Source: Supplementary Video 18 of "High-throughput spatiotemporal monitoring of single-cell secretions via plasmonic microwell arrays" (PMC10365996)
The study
The authors place single cells in microwells on a gold film pierced with nanoholes. Material binding to the gold shifts its optical resonance, which a camera records as a change in transmitted near-infrared light, without labels.

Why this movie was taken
It is part of a comparison of two kinds of programmed cell death in K562 human leukaemia cells. This cell was treated with TNF-alpha (50 ng/ml) and SM-164 (100 nM) to induce apoptosis. The gold carries no receptor, so any released material that sticks can give signal. The single panel is a computed map, not a picture of the cell: colour (0 to 500, dark blue to dark red) is the absolute intensity change from the first frame, after background correction, with positions occupied by the cell masked out. The dotted circle is not explained; it may be the well border or the analysed region. Frames are 2 min apart; the printed clock runs 0 to 446 min. No scale bar.

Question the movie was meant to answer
When, where and how much material is deposited on the surface around a cell undergoing apoptosis?

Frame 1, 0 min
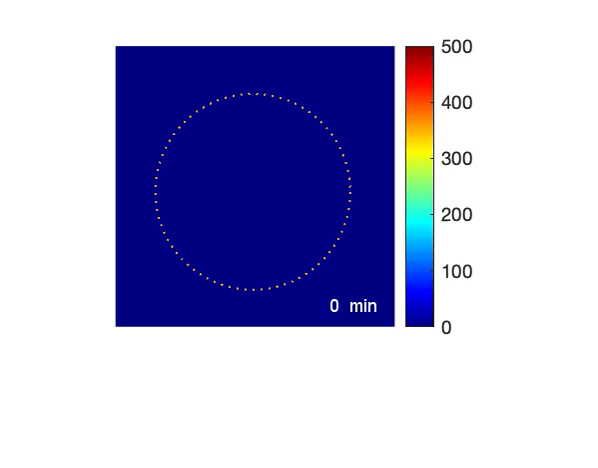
A single K562 leukaemia cell sits in a microwell over nanohole gold, and the experiment asks what it sheds as it is pushed into apoptosis. From other work, TNF-alpha binding to TNFR1 normally favours survival, because cIAP1/2 ubiquitinate RIPK1 and sustain NF-kB signalling. SM-164 mimics Smac and binds cIAP1, cIAP2 and XIAP; at 100 nM it removed cIAP1 within 1 h in hepatoma lines without lowering XIAP (PMC3519882). RIPK1 can then join FADD and caspase-8, and the executioner caspases run unrestrained. Caspases cleave ROCK1, which drives forceful contraction and blebbing (PMC8087448), while the plasma membrane typically stays sealed until late. An apoptotic cell should therefore release packaged material, such as vesicles and apoptotic bodies, and spill soluble protein only if it later undergoes secondary necrosis. The bare gold reports whatever sticks within its shallow sensing zone, without identifying it; material that diffuses away goes undetected, and an absolute change cannot distinguish binding from loss.

At 0 min the map is uniformly zero by definition, since this frame is the reference, so it does not show that the gold is clean. The cell does not appear in the map, but the paired transmitted-light film of the same well shows it off-centre, nearly round and without large blebs. The dotted circle coincides with the well's rim, so deposition can be followed across the whole floor around the cell.

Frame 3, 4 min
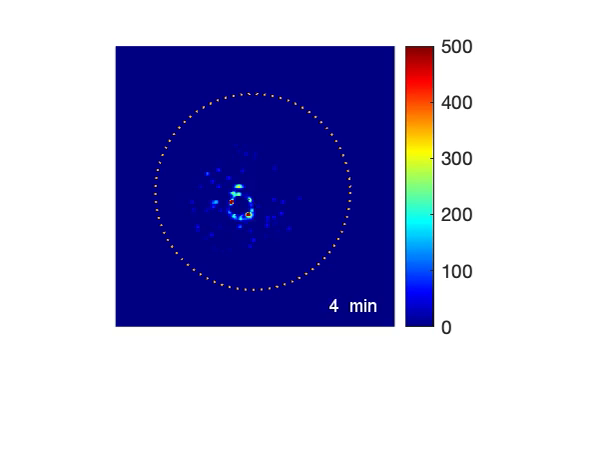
The cell now gives away its position: a broken ring of signal surrounds a blank patch slightly off the well's centre, most likely the masked K562 cell. The strongest changes hug its edge, with two spots near the top of the scale and another patch just off one side. The cell could be shedding membrane that sticks beside it, but its edge shifting, ruffling or starting to bleb beyond the mask would change the signal in the same place, and the absolute scale cannot separate them.

Four minutes is probably too short for cIAP loss, caspase-8 activation and cytoskeletal cleavage if the drugs were just added, although their timing is not given. I therefore favour edge movement over apoptotic release. Faint, separate spots also surround the cell and thin out before the dotted circle. They could be a few vesicles or light scattered by the cell; only spots that persist would support deposition. Nothing suggests a bulk spill from a ruptured membrane.

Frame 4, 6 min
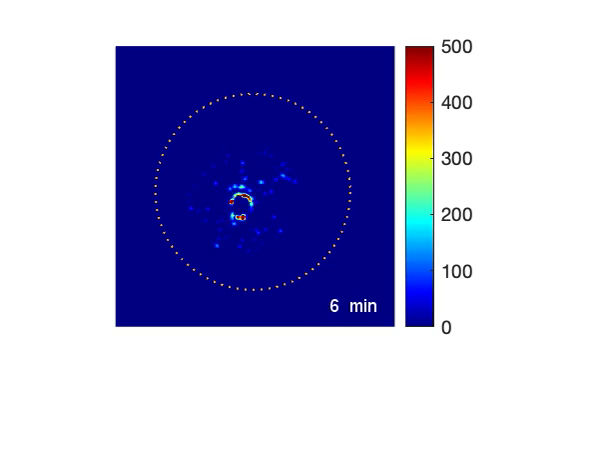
The cell's margin is still being remodelled, and this interval favours movement over lasting deposition. The strong signal at the cell's edge has redistributed within two minutes: one side now carries a near-continuous arc that reaches the top of the scale, the lower-right hot spot is gone, and a new one sits at the bottom edge. Material stuck to gold should mostly stay put, so a cortex that ruffles, rocks or shifts its contact with the gold explains this better. Actomyosin activity in a living cell could do that; early blebbing is possible, but no discrete rounded bleb can be made out. The mask following a moving edge could add to it.

Two sites do persist, the spot on the left edge and a weaker patch just above the cell, so a little adhered material there remains possible. Most outlying spots have vanished and others appeared elsewhere, which argues against stably bound vesicles and fits transient contacts or scattered-light fluctuations. There is still no spreading halo that would suggest membrane rupture.

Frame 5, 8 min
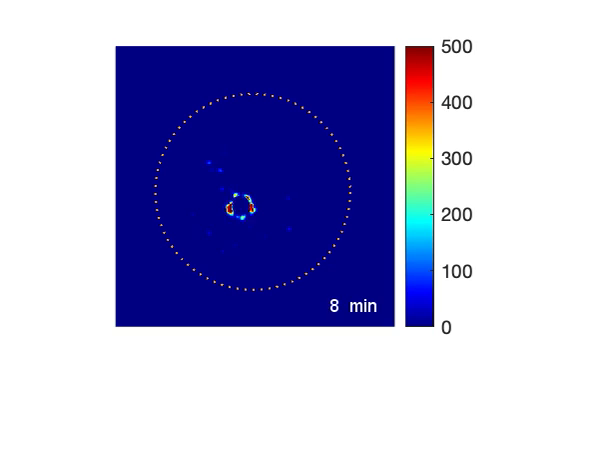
The cell is still moving at its margin and has left almost nothing durable on the gold. Its strongest edge signal has switched from the top and bottom to the two opposite flanks, while the blank cell patch stays about the same size and in nearly the same place. A living cell whose cortex contracts and relaxes, or that rocks on its contact with the gold, could produce this; early blebbing remains possible, but no bleb is resolved.

Because each map is compared with time zero, sites that go dark have returned close to their starting level, which bound vesicles should not do unless they detach. The patch above the cell is gone and the left spot has shifted along the edge, so I withdraw both as candidate deposits. The surrounding spots have nearly all faded together, pointing to a shared cause such as changing scattered light rather than many separate vesicles. No apoptotic release is evident yet.

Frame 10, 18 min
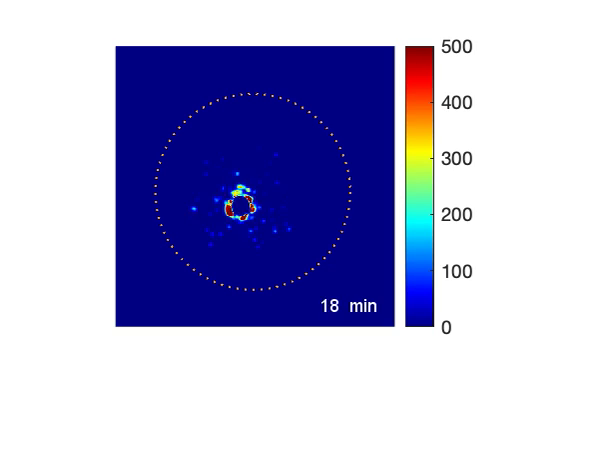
The cell is still reshaping its margin, but one site now builds instead of flickering. Just above the cell, a faint patch at 14 min becomes a strong spot by 16 min and a wider cluster touching the edge by 18 min. The paired transmitted-light film shows a compact, slightly angular cell whose outline stops short of that cluster, so no visible protrusion or bleb lies over it. A thin sheet too faint to see, membrane left there, or a change in the light bent around the cell's edge all remain possible; only persistence would establish a deposit. Around the rest of the margin, signal nearly collapsed at 14 min, leaving one strong site, then returned as an almost complete ring, so cortical movement or changing contact still explains most of it.

The spots farther out fade and return as a group, most widely at 18 min, which does not look like steady vesicle release. Some reappear at the same positions, so I correct my earlier reading: their fading need not mean detachment. They may be fixed particles or gold sites hovering near detection. Apoptotic shedding remains unproven, with no broad, continuous spill.

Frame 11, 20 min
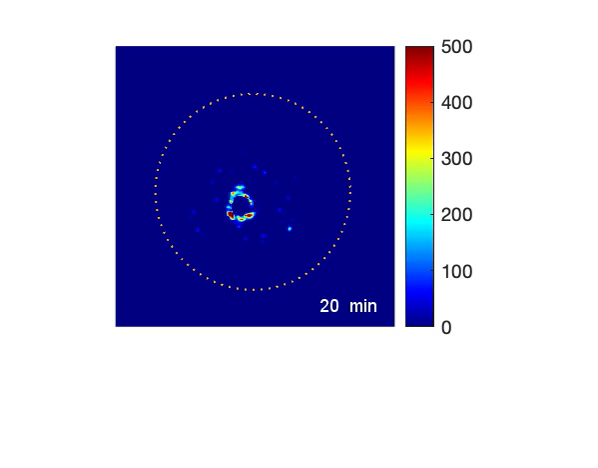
The cell is still shifting its contact with the gold, and the site building above it has stopped growing. Its outermost part stays in place but weakens from roughly 300 to 200, while the portion nearest the cell thins into the edge ring. Loosely attached membrane coming away, or a change in the light bent around a moving edge, would do this; the paired film shows no bleb withdrawing there. A stable deposit should not have faded, so that site remains only a weak candidate.

Elsewhere, the flank signals drop and the strongest now sit at the two lower corners. The outline loses one square corner but stays the same height, so the cell has probably rocked or relaxed its cortex locally rather than stretched.

Most distant spots dim or vanish, but one, well to the lower right of the cell, brightens at the position it held at 18 min. Opposing the general fading, it could be a particle settling onto the gold, perhaps a vesicle. One spot cannot establish apoptotic shedding.

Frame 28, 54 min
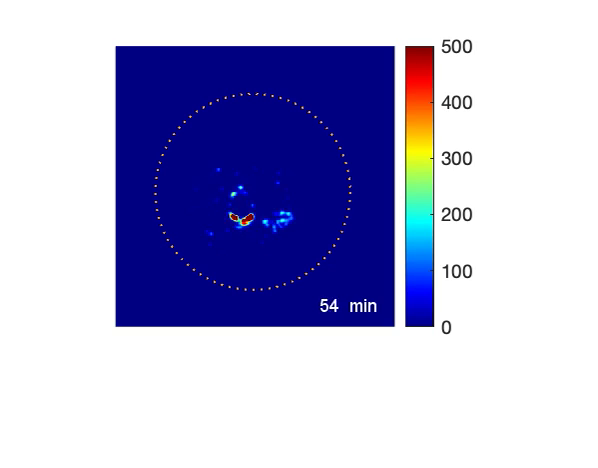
The cell keeps reshaping its margin, and a patch of signal appears away from it that could be released material but lacks a visible source. Between 52 and 54 min clustered spots, together nearly as wide as the cell and mostly 100 to 200, appear beyond its lower right edge with a clear gap between them. That one-sided grouping would fit a local burst of vesicles or membrane fragments better than a soluble spill. Yet the paired film shows no body there and no darkening at those positions, and the cell itself is compact with no released body, so I treat it as a weak candidate; persistence will tell.

The margin flared into a strong ring at 26 min, nearly vanished at 28 to 30, 36 and 42 min, and was strong again between, at 38 to 40 and 46 min. Most of that signal was therefore reversible edge movement, not deposit. By 54 min the lower edge carries a saturated arc where the outline bulges slightly; the cell is probably pressing there, though deposition may contribute. The isolated spot I suggested was settling at 20 min came and went at the same site, so I withdraw that reading.

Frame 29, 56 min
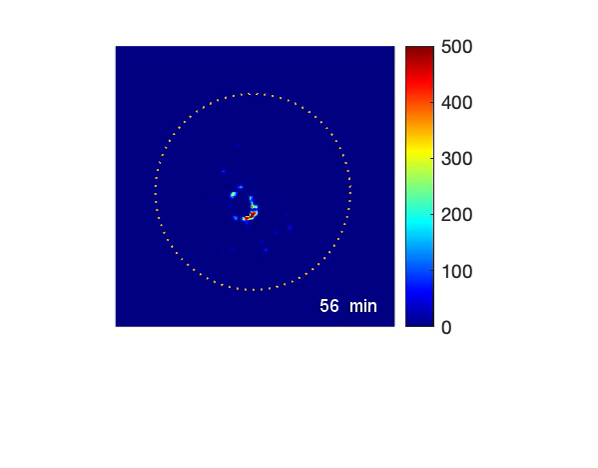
The patch beyond the cell's lower right edge has not stayed on the gold: the whole cluster drops out within two minutes, leaving only a few faint spots nearby. Vesicles or fragments bound to the surface should not all leave together. A drifting clump or a long protrusion should also have been visible, and the paired film shows neither and no change in light there before, during or after. A transient in the background correction near the detection limit now fits best, so this cluster says little about release.

The cell meanwhile keeps shifting its contact. The lower left part of the saturated arc falls to about 100, while the lower right part stays saturated and weaker signal now climbs the right flank. The cell has probably rocked or pushed its cortex to that side, where its outline carries a small corner but no rounded bleb. The spot at its upper left edge holds near 200, but two frames cannot separate deposit from steady contact. Apoptotic shedding remains unproven.

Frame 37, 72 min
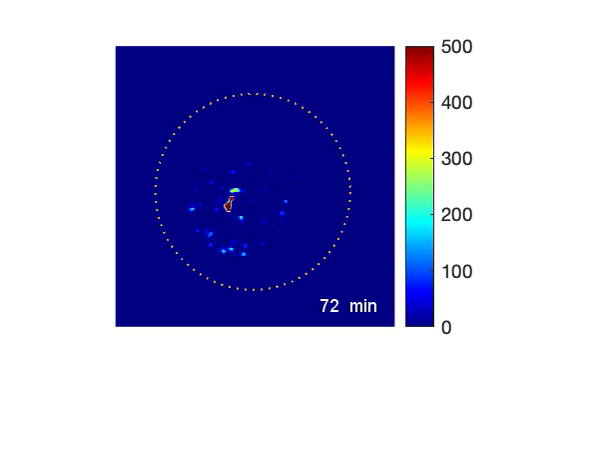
The cell has shifted its strongest contact from its lower right edge to its left side, more likely by rocking or reshaping its cortex than by shedding. The lower right edge stays strong through 62 min. By 64 min the lower left matches it, and by 72 min a saturated patch flanks the left while the right is nearly silent. The paired film shows a smooth, round cell at 72 min, so no visible bleb explains the patch; membrane left there is possible, but its shape is still changing. The upper left spot I was watching weakened and moved, so it is not a stable deposit.

At 66 min almost all signal, near and far, drops out together and then returns. Focus in the paired film is steady through this. The cell then looks unusually like it did at the start, which would empty its edge signal because each map is compared with that frame; the simultaneous loss of distant spots still needs another cause, perhaps the background correction.

A loose arc of spots now lies below the cell, several at sites seen at 64 and 70 min. This recurrence, including one site from the earlier lower right group, fits fixed particles or gold sites near detection. Apoptotic release remains unproven.

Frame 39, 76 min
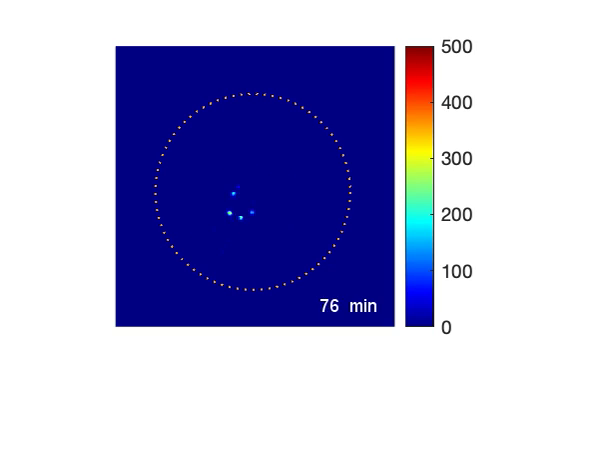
The cell has lifted or rocked off most of its recent contacts, leaving little evidence of material stuck beneath them. The saturated left flank falls to one spot near 200 by 74 min while the lower edge saturates in two places, so the strongest contact moves around the margin within one frame. That speed fits cortical movement, and the paired film still shows a compact cell without a rounded bleb. It also argues against my suggestion that the left patch included membrane left on the gold.

By 76 min only four main spots, roughly 100 to 250, outline the cell's left and lower margin. As at 66 min, the cell again closely resembles its starting appearance, which would quiet its edge in a map compared with time zero, while focus stays steady. Nearly all the distant spots vanish too, perhaps through the background correction, which could hide weak deposits, so the quiet map does not prove the gold is clean. One lower-edge site persists through all three frames, but it touches the cell, so steady contact is as likely as deposition. Nothing here shows apoptotic release.

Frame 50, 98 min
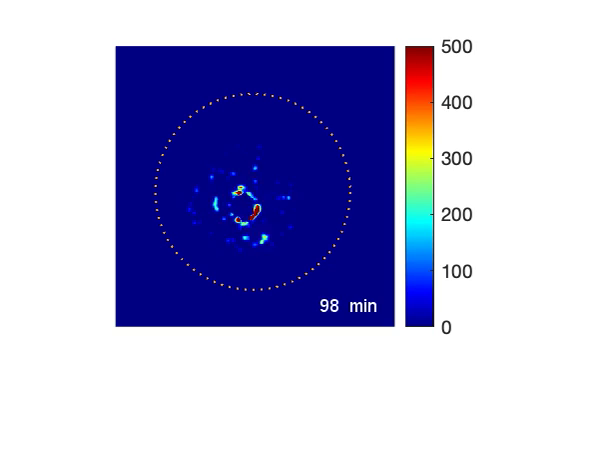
The cell begins to bleb, the first clear sign that it is executing apoptosis. In the paired film a small knob pushes out from its lower edge at 80 min, lobes change position from frame to frame by 88 min, and by 98 min bright rounded lobes fill a cell whose outlined area has grown by about a fifth. From other work, caspase-cleaved ROCK1 drives such forceful contraction and blebbing (PMC8087448); no caspase is reported here. The gold at the margin follows this restlessness. Signal stays sparse to 80 min, saturates at the lower right by 84, rings much of the cell by 88, then moves to the right flank at 90 and the lower edge at 94. By 98 min the lower right and upper edges dominate. Blebs pressing down and retracting explain this better than accumulating deposit.

At 98 min a wide scatter appears around the cell, including a short arc off its left side and a cluster near 200 to 300 below right. Most of it was absent or faint at 94 min. Vesicles landing would fit a blebbing cell, but no detached bodies or matching darkening are visible at those sites, so a map fluctuation is a strong alternative. Persistence must decide; no continuous spill suggests rupture.

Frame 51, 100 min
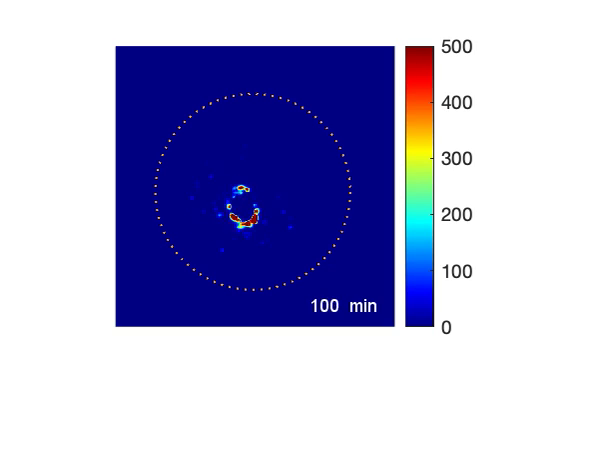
The cell goes on blebbing and pressing on the gold at its margin, but the wide scatter around it has not lasted, so the candidate vesicle landing at 98 min fails the persistence test. The short arc off its left side and the cluster below right both disappear within two minutes, and most other outlying spots fade together. The paired film shows no body or change in light coming or going at those sites, so a fluctuation of the map near its detection limit fits better than bound vesicles.

At the margin, two separate lower contacts become a nearly continuous saturated arc, while the upper right edge goes silent. The paired film explains the direction: the whole cell shifts slightly downward and a lobe pushes out at its lower right corner, while a small knob at the upper right is lost. This is blebbing and displacement, not elongation, since the cell's height and area hardly change. Above the cell, the outer spot keeps its place and strengthens as the inner part weakens; it lies outside the outline and is worth following as a weak deposit candidate. Release onto the gold remains unproven.

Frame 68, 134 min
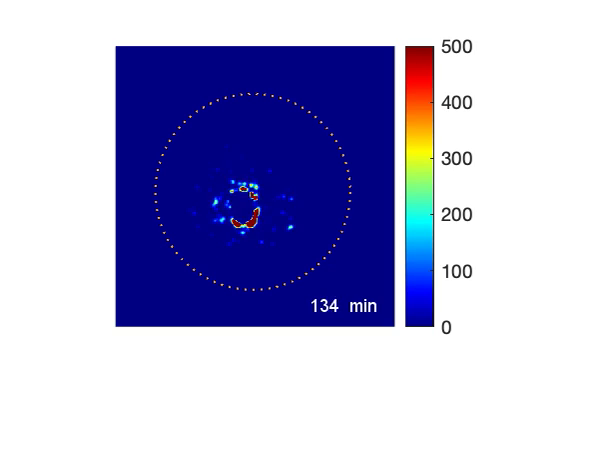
The cell breaks up into a cluster of rounded bodies, and its grip on the gold changes as they form. In the paired film two large rounded lobes stand out by 112 min; from about 120 min more push outward and upward, so that by 134 min the cluster is elongated and its outlined area is nearly 1.8 times that at the start. The bodies stay attached, so this is the blebbing and fragmentation stage of apoptosis rather than dispersal.

Signal narrows to one saturated patch at the lower left edge from 102 to 122 min, beside one of the large lobes, then by 128 min it has largely given way to saturated contacts at the upper left and along the lower right. Twenty minutes in one place and then loss fits a lobe held down and withdrawn, rather than firmly bound membrane. The outer spot above the cell that I was following also faded by 106 min, so it fails as a stable deposit.

By 134 min the lower right arc is thick, and a new cluster of about 100 to 300 lies just beyond the upper edge, where bodies have extended. Scattered spots return after near-silence at 128 min. The isolated one to the lower right reuses its 100 and 116 min site, favouring a fixed particle or gold site over fresh vesicles.

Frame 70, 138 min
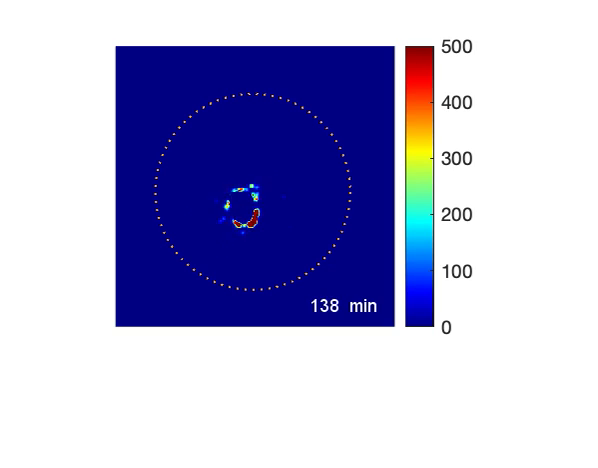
The fragmenting cell keeps one firm contact with the gold along its lower right edge while its upper bodies move. The lower right arc stays saturated and in place throughout, beside a large rounded body that the paired film shows holding its position at the lower end; a body resting on the surface would do this, though membrane deposited beneath it is possible and saturation hides any further build-up. At the upper edge, the saturated patch widens and merges with part of the cluster beyond it at 136 min, then shrinks to a thin broken line by 138 min, as a new contact near 300 appears on the left flank. In the paired film the upper left of the cluster bulges outward to that flank at 138 min, so shifting bodies explain the exchange.

Most of the signal cluster above the cell is lost, so fragments shed there now look unlikely; one spot survives, but it dimmed at 136 min. The outer scatter fades over both steps, without the persistence expected of bound vesicles. A small spot just below the cell holds its position but weakens, so it is only a weak deposit candidate. The cell is in apoptotic blebbing, yet nothing detached from it is visible.

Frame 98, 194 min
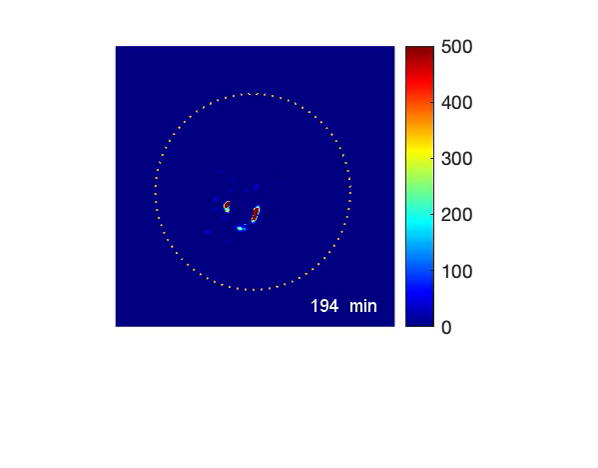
The cell reaches its most fragmented and spread state, then begins to pull in. The paired film shows many bright bodies, some elongated, moving about within the cluster and thin spikes projecting from its upper left around 154 to 168 min; the outlined area peaks at about twice the starting value near 168 min and falls by roughly a fifth by 194 min as upper bodies draw in. No body is seen to detach.

The gold follows this. By 148 min the right flank is saturated almost end to end. Strong contact builds on the left at 156 and the upper left at 166, but the upper left has largely faded by 176 min. This turnover fits bodies that press down and retract. The lower right arc outlasts all earlier contacts, appearing in every frame for nearly an hour. It shrinks from its lower end to a short flank patch by 194 min, so firmly deposited membrane could explain only the part that remains; a steady contact is as likely.

The spot just below the cell deserves more weight than I gave it: it stays at nearly the same site and recovers to about 200 by 184 to 194 min, though it dims at 166. It lies just beyond the outline, parallel to the cell's edge, so light bent around the cell is possible as well as adhered material. No broad spill indicates membrane rupture.

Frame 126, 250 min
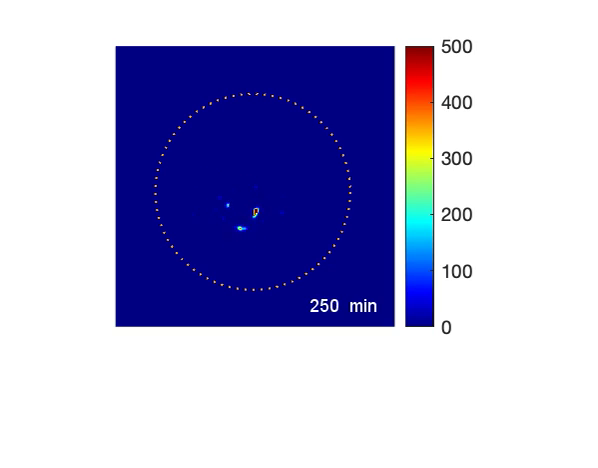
The cell has finished its violent blebbing and become an almost still cluster of bodies. In the paired film its outline, which changed by about 10% between frames during fragmentation, now changes by 2 to 3%, and its area holds near 1.6 times the starting value until a brief shift of the whole cluster at 248 to 250 min. That order, active blebbing then stillness, fits contractile force running down in a dying cell; it does not by itself show the membrane's state.

What remains on the gold is mostly two fixed sites. The left contact declines from saturated to near 50 by 232 min, then only partly recovers, so it was a reversible contact rather than firmly bound membrane. A scatter around the cell at 212 min is gone by 222 min and again fails as vesicle deposition. The right flank patch stays put and saturated to 232 min, then shrinks to a small core still near the top of the scale, as a body easing off or loosely held membrane would.

The spot just below the cell is now the best deposit candidate, holding its site at roughly 200 to 300 throughout while the left contact fades. The paired film darkens there by about 200 min and stays darker, the sign that binding should give, though light bent around the cell could do the same. No spill suggests rupture.

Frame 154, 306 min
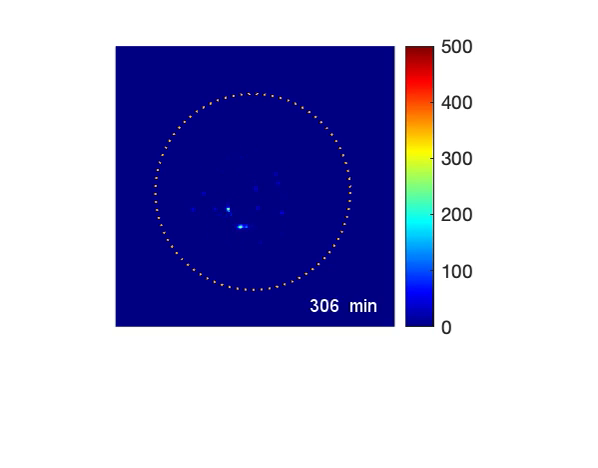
The cell's remains draw together, and it keeps losing its contacts with the gold. In the paired film the cluster compacts: its outlined area falls from about 1.6 times the starting value to about 1.35 times by 306 min, as bodies at its top pull in. Nothing is seen to leave, so this looks like compaction of attached bodies rather than release.

The long-lived right flank patch is the main loss. It keeps a saturated core at 268 min, shrinks by 278, is a single spot near 200 by 288, and is gone by 306. Its gradual fading fits a body easing off, or loosely held membrane detaching; it rules against the firmly deposited membrane I had allowed there. The spot just below the cell keeps its site but saturates at 268 min, stays strong to 296, then drops to about 200. This rise and fall weakens it as a stable deposit in the map, although the paired film stays darker there throughout, so some adhered material could remain. The left contact flickers without net growth.

Scatter around the cell at 268 to 278 min fades again, and a lone spot well above it appears only at 288, with no body visible there. Without a broad deposit, membrane rupture is not evident.

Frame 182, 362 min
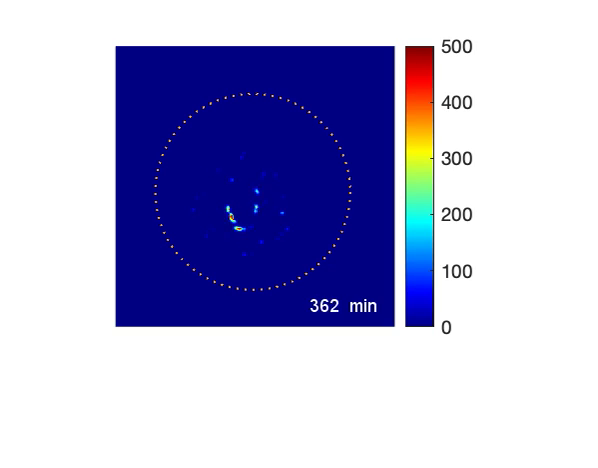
The cell's remains stir once more, pushing a rounded body out on the right and pressing back onto the gold along the lower left. In the paired film the body bulges from the right side at about 328 min, stands clear of the cluster to about 338, and has folded back by 344 min. The right flank of the map saturates over exactly those minutes and is a weak spot by 344, so it was a body touching down and retracting, not bound material. Stillness before this was therefore not complete loss of movement; residual contraction or passive settling of bodies could both do it.

By 316 min the left contact extends down toward the site below the cell. It is saturated at its core by 324, enlarges at 334, then shrinks to a smaller saturated core that lasts to 362 min. A body held against the surface would do this. Membrane left there could explain the lasting core, which is worth following, but the enlarged part was reversible.

The site below the cell falls below 100 at 354 min and rises again to saturation, yet the paired film darkens there steadily, so the dip may lie in the map's correction rather than in material leaving. The scatter at 362 min partly reuses earlier sites, including one to the right, favouring fixed particles or gold sites over fresh vesicles. No rupture is evident.

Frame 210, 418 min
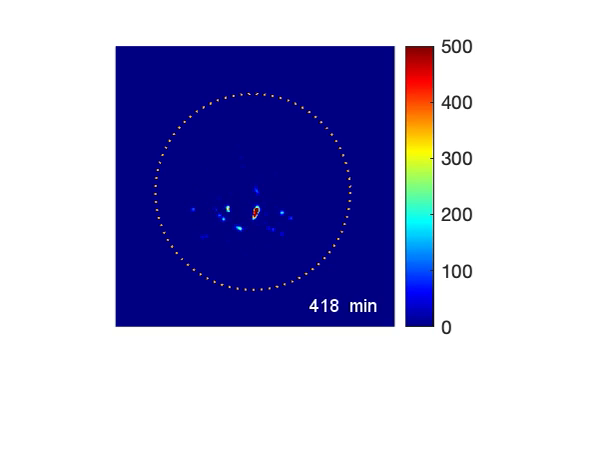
The cell's remains now lie almost motionless, while their strongest signal moves from the lower left margin to the right flank. The right flank rises from about 200 to saturation by 366 to 368 min and then holds a small patch. At 410 min nearly everything in the map disappears, including the left site, the site below the cell and most of the right patch. By 412 min the sites are back, and the right patch is about twice its former size, which it keeps to 418 min. In the paired film the bodies barely move through this and the light at the sites does not change, so the two-minute loss is almost certainly in the map's correction, not material leaving and returning. The sudden enlargement is suspect for the same reason; a body settling there, or membrane accumulating, could contribute, but this flank carried a similar patch earlier and lost it.

The lower left core I thought worth following falls to about 100 to 150 by 372 min and is gone by 400, so it was reversible contact. The site below the cell weakens in the map, but the paired film stays darker there, keeping some adhered material possible. Several outer spots return at their former sites after 410 min, favouring fixed particles or gold sites over fresh vesicles. No rupture is evident.

